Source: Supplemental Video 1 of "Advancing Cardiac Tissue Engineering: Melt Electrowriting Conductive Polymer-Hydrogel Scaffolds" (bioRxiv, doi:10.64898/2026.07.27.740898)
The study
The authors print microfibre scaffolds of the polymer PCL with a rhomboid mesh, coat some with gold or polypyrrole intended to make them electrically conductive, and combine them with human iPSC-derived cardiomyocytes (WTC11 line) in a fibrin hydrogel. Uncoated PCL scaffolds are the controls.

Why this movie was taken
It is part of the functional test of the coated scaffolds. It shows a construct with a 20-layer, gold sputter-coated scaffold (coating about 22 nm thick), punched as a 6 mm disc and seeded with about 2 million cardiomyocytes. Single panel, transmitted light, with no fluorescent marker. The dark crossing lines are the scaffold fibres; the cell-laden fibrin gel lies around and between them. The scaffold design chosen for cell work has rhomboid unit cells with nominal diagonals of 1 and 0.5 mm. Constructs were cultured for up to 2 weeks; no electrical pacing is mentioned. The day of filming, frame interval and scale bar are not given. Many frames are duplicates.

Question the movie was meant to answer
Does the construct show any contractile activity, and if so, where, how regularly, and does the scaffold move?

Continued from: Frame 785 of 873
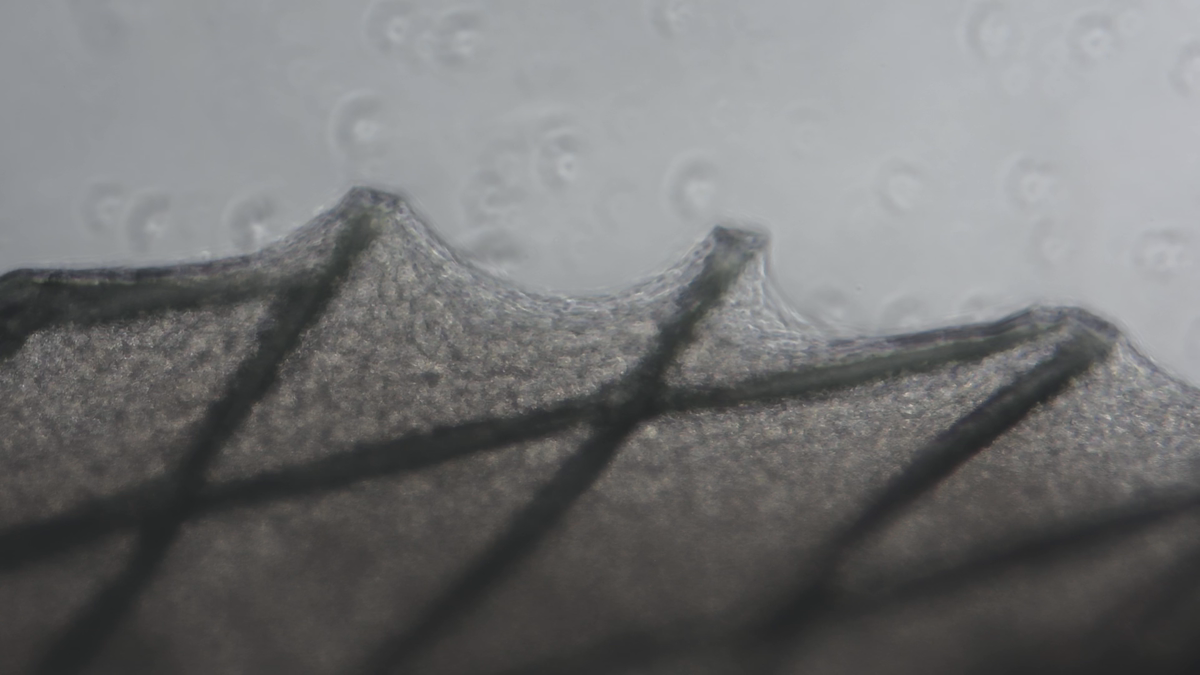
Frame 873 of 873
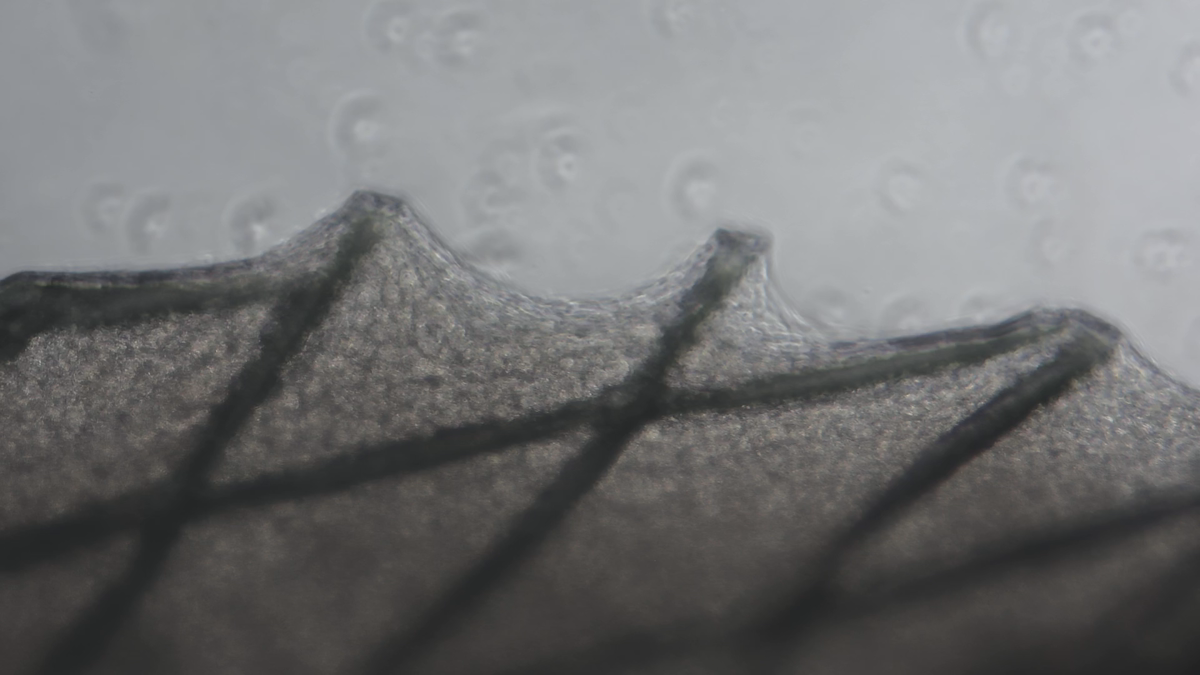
The cardiomyocytes end the movie in a contraction, the third since the last sample. In the final cycle the margin fibre and nearby gel begin inward, ease outward, stay near rest for part of the cycle, then are pulled inward again and reach full excursion just before the last frame, while particles outside stay still. Sarcomeres are therefore probably bearing force at the end, and the inward position is not lasting compaction.

Compared with the near-rest state at the previous sample, all three tips sit inward with their gel and have swung along the rim toward the farthest tip. The long tip has moved most, the middle tip about two thirds as far and the farthest about half as far. The farthest tip is still moving inward in the last frames after the margin fibre has stopped, which repeats the delay of earlier beats. Cells across these openings are probably active in quick succession, but fibres joining them could also carry a pull from one to the next.

Overall, the construct beats repeatedly and regularly and reversibly moves its mesh at this rim; electrical conduction and any benefit from gold remain untested here.

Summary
Cardiomyocytes in this fibrin gel probably depolarise spontaneously, raise their calcium and shorten their sarcomeres. The gel passes the pull to the PCL fibres, and both recoil when the cells relax. In the first beat the construct slides slightly along its rim, is drawn steeply inward from about frame 7, peaks near frame 19 beside the long tip and about frame 25 at the farthest tip, and is back at rest by about frame 37. At the peak the tissue is shortened by about 1% between rim and interior. The cycle repeats throughout: 24 inward pulls come 37 frames apart, each within about a frame of an even rhythm, with similar excursions, no missed beat and no lasting inward shift. Frames 187 and 629 fall near rest, and frame 873 is contracted.

The resting margin, crossings and tips stay the same, so fibre and gel appear to behave elastically, without visible compaction, detachment or contracture. The frame interval is unknown, so rate and speed cannot be given. Conduction between cells was not visible. One shared rhythm fits many cells pulling nearly together, but the far side follows the long-tip side by about a sixth of a cycle.

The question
The movie answers this largely, for the part of the rim it shows. Contractile activity is clear: gel and fibre move inward and return while particles outside stay still (compare frames 187 or 629 with 873). It is present in all of the tissue in view, including the far side, where the gel also shortens by about 1%. The scaffold moves too, by about a tenth of a fibre's width at the long tip, about 70% of that at the middle tip and half at the farthest. It is mostly carried and tilted by the tissue, because distances between tips and crossings change by less than 0.5%. The rhythm is very regular, and it is not a repeated clip, since a loose particle outside the tissue keeps drifting across the beats. In another study, fibrin and iPSC-cardiomyocyte tissues on melt-electrowritten mesh also beat in a coordinated way and visibly deformed the mesh [PMC13577836]. Activity across the disc is unknown. No uncoated control appears, so gold's effect is untested. This study's polypyrrole construct, in its own movie, is shifted bodily about every 150 frames, but in its first beat the tissue in view deforms by only about 0.1%.

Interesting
1. The margin fibre spends roughly half of each cycle inward. Prolonged calcium release, immature SERCA function or viscoelastic recoil could explain this. The duration is fairly certain, the cause is not. Time-stamped calcium and motion recordings, with and without isoproterenol, would help separate cellular relaxation from material recoil.

2. The tissue near the farthest tip starts its pull about six frames after the long-tip side, beat after beat, although it shortens about as much. Fewer active cells there is therefore a poor explanation for the smaller movement of that tip. Later activation or slow mechanical transmission could cause the delay. I am confident of the delay, not of the reason. Calcium mapping with optical flow would show whether excitation follows the same order.

3. Before each steep inward pull, the whole view slides along the rim almost as one piece. Tissue outside the view may be contracting first and towing it, or elastic recoil from the last beat may be finishing. The slide is fairly certain, the source is a guess. Filming the whole disc would show which region moves first, and blocking contraction locally, for example with blebbistatin, would test whether the tow disappears.

